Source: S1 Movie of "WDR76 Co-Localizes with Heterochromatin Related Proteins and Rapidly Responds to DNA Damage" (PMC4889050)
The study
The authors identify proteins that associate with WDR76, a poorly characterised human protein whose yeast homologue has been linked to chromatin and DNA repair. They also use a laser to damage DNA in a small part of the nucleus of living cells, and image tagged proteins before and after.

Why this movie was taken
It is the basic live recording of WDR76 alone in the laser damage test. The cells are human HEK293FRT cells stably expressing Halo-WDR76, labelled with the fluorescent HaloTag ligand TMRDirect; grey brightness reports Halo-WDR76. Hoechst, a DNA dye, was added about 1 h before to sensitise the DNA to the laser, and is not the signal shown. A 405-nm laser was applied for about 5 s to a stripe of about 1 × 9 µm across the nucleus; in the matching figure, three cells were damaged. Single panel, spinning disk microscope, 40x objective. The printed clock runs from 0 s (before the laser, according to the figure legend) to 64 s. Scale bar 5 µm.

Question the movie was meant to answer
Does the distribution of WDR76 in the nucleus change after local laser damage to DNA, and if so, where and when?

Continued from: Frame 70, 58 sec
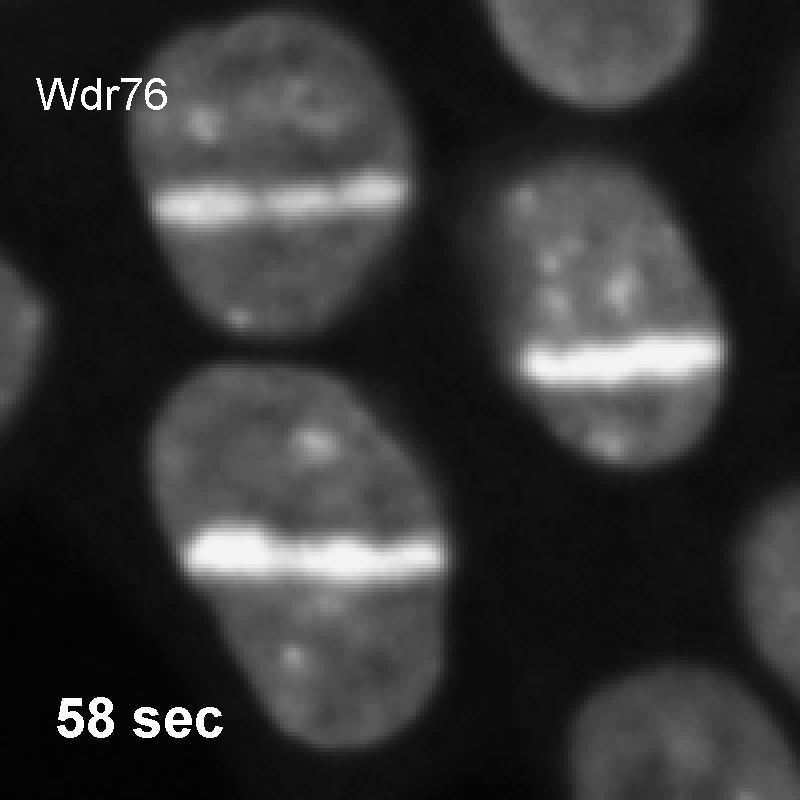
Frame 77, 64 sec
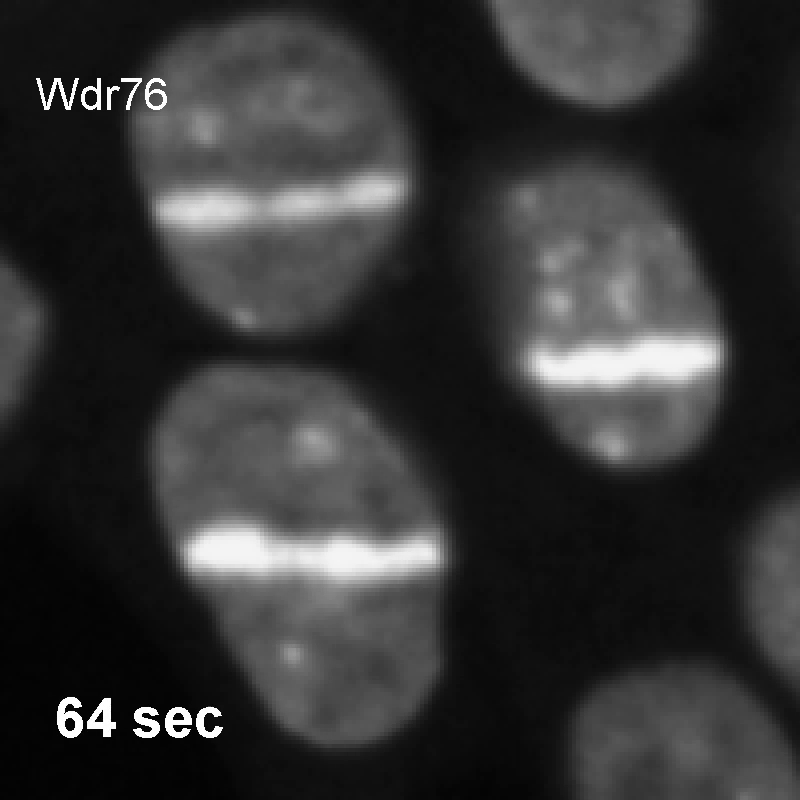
WDR76 remains held on damaged chromatin in all three nuclei to the end of the recording, with binding and release close to balance. The first stripe is level with 58 s, so its slow loss does not visibly continue over these last seconds. The second stripe narrows very slightly as its nucleus shrinks in profile, which fits a small focus change better than release. The third stripe stays largely at the display limit.

In the third nucleus the brightest focus elongates and weakens and the upper-edge focus fades, while small foci beside the stripe and the one at the lower edge sharpen, and the stripe barely changes. This fits chromatin shifting through the focal plane better than further WDR76 capture.

The movie therefore answers its question: WDR76 concentrates at the damage within seconds, draws down the nucleoplasmic pool, and stays confined there for at least 40 to 60 s, depending on the cell; probable pauses in the recording make the true times in the first two cells longer. Unstriped neighbours never form a line. What WDR76 binds there, and when it leaves, remain open.

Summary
WDR76 is a nuclear WD40-repeat protein, a class that typically docks other proteins. At 0 s it occupies a nucleoplasmic pool and a few foci, and is weaker in probable nucleoli. Laser damage creates local binding sites, and WDR76 already in the nucleus gathers there, too fast for new synthesis; diffusion and retention are the likely route.

Three nuclei respond in turn. By the printed clock the first stripe is faint at 3 s and clear by 5 s, the second begins as a streak at 6 s and is strong by 9 s, and the third begins at 24 s and is clear by 26 s. Each damaged nucleus loses roughly a tenth of its signal in one step at the laser, which fits bleaching. Its total then stays nearly level while the stripe grows and the nucleoplasm and most foci dim, which fits redistribution of a shared mobile pool. The third cell's record has no breaks: its stripe makes about half its visible gain within about 10 s and slows by 25 s. Near the end all three are close to steady state, although display saturation hides small changes in the second and third. The stripes stay narrow and tilt with their nuclei, so WDR76 probably remains held on damaged chromatin.

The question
Yes. WDR76 moves from a diffuse and focal distribution into a stripe on laser-damaged chromatin within seconds, and remains there until 64 s. The 0 s frame shows no stripe; 10 s shows two, while the third nucleus is still unstriped; 24 s catches that nucleus beginning to respond; and 41 and 64 s show all three retained. Sequential responses and unstriped neighbours make a field-wide artefact unlikely, and slow growth from a dimmed band argues against laser-converted Hoechst (PMC6392149), though no untagged control is shown. Where is clear; when is less so. Several nuclei jump together at seven points up to 24 s, three of them when a cell is hit, so the clock probably omits several seconds each time. The sudden steps in the first two stripes are therefore not bursts of binding. The movie does not show which lesion or partner WDR76 recognises, whether it contributes to repair, or when it leaves.

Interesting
1. Foci lose WDR76 as stripes grow, most clearly the brightest focus in the third nucleus between 24 and 41 s. They may exchange with the mobile pool. In the study's companion movie WDR76 foci largely overlap CBX5 (HP1), so they are probably heterochromatin, though human WDR76 also forms foci under replication stress or proteasome inhibition (PMC4389229). Moderately sure: focal movement contributes, and some foci sharpen again by 64 s. Photobleach single foci with and without damage, using z-stacks and a heterochromatin marker.

2. WDR76 loads unevenly along stripes: gaps persist in the first, while the second has a heavy edge. Chromatin density or nucleolar exclusion could set local binding. Sure of the pattern, unsure of the cause. Co-image a histone, a nucleolar marker and a lesion marker.

3. The first stripe plateaus lower and loses about a tenth of its enrichment between 33 and 58 s, then levels. Its nucleus's total signal barely changes and an unstriped neighbour does not dim, so slow net release is likelier than bleaching. Low to moderate confidence: focus drift remains possible, and the other stripes are saturated. Record longer at unsaturated exposure with true timestamps, calibrated laser dose and FRAP on the stripe.

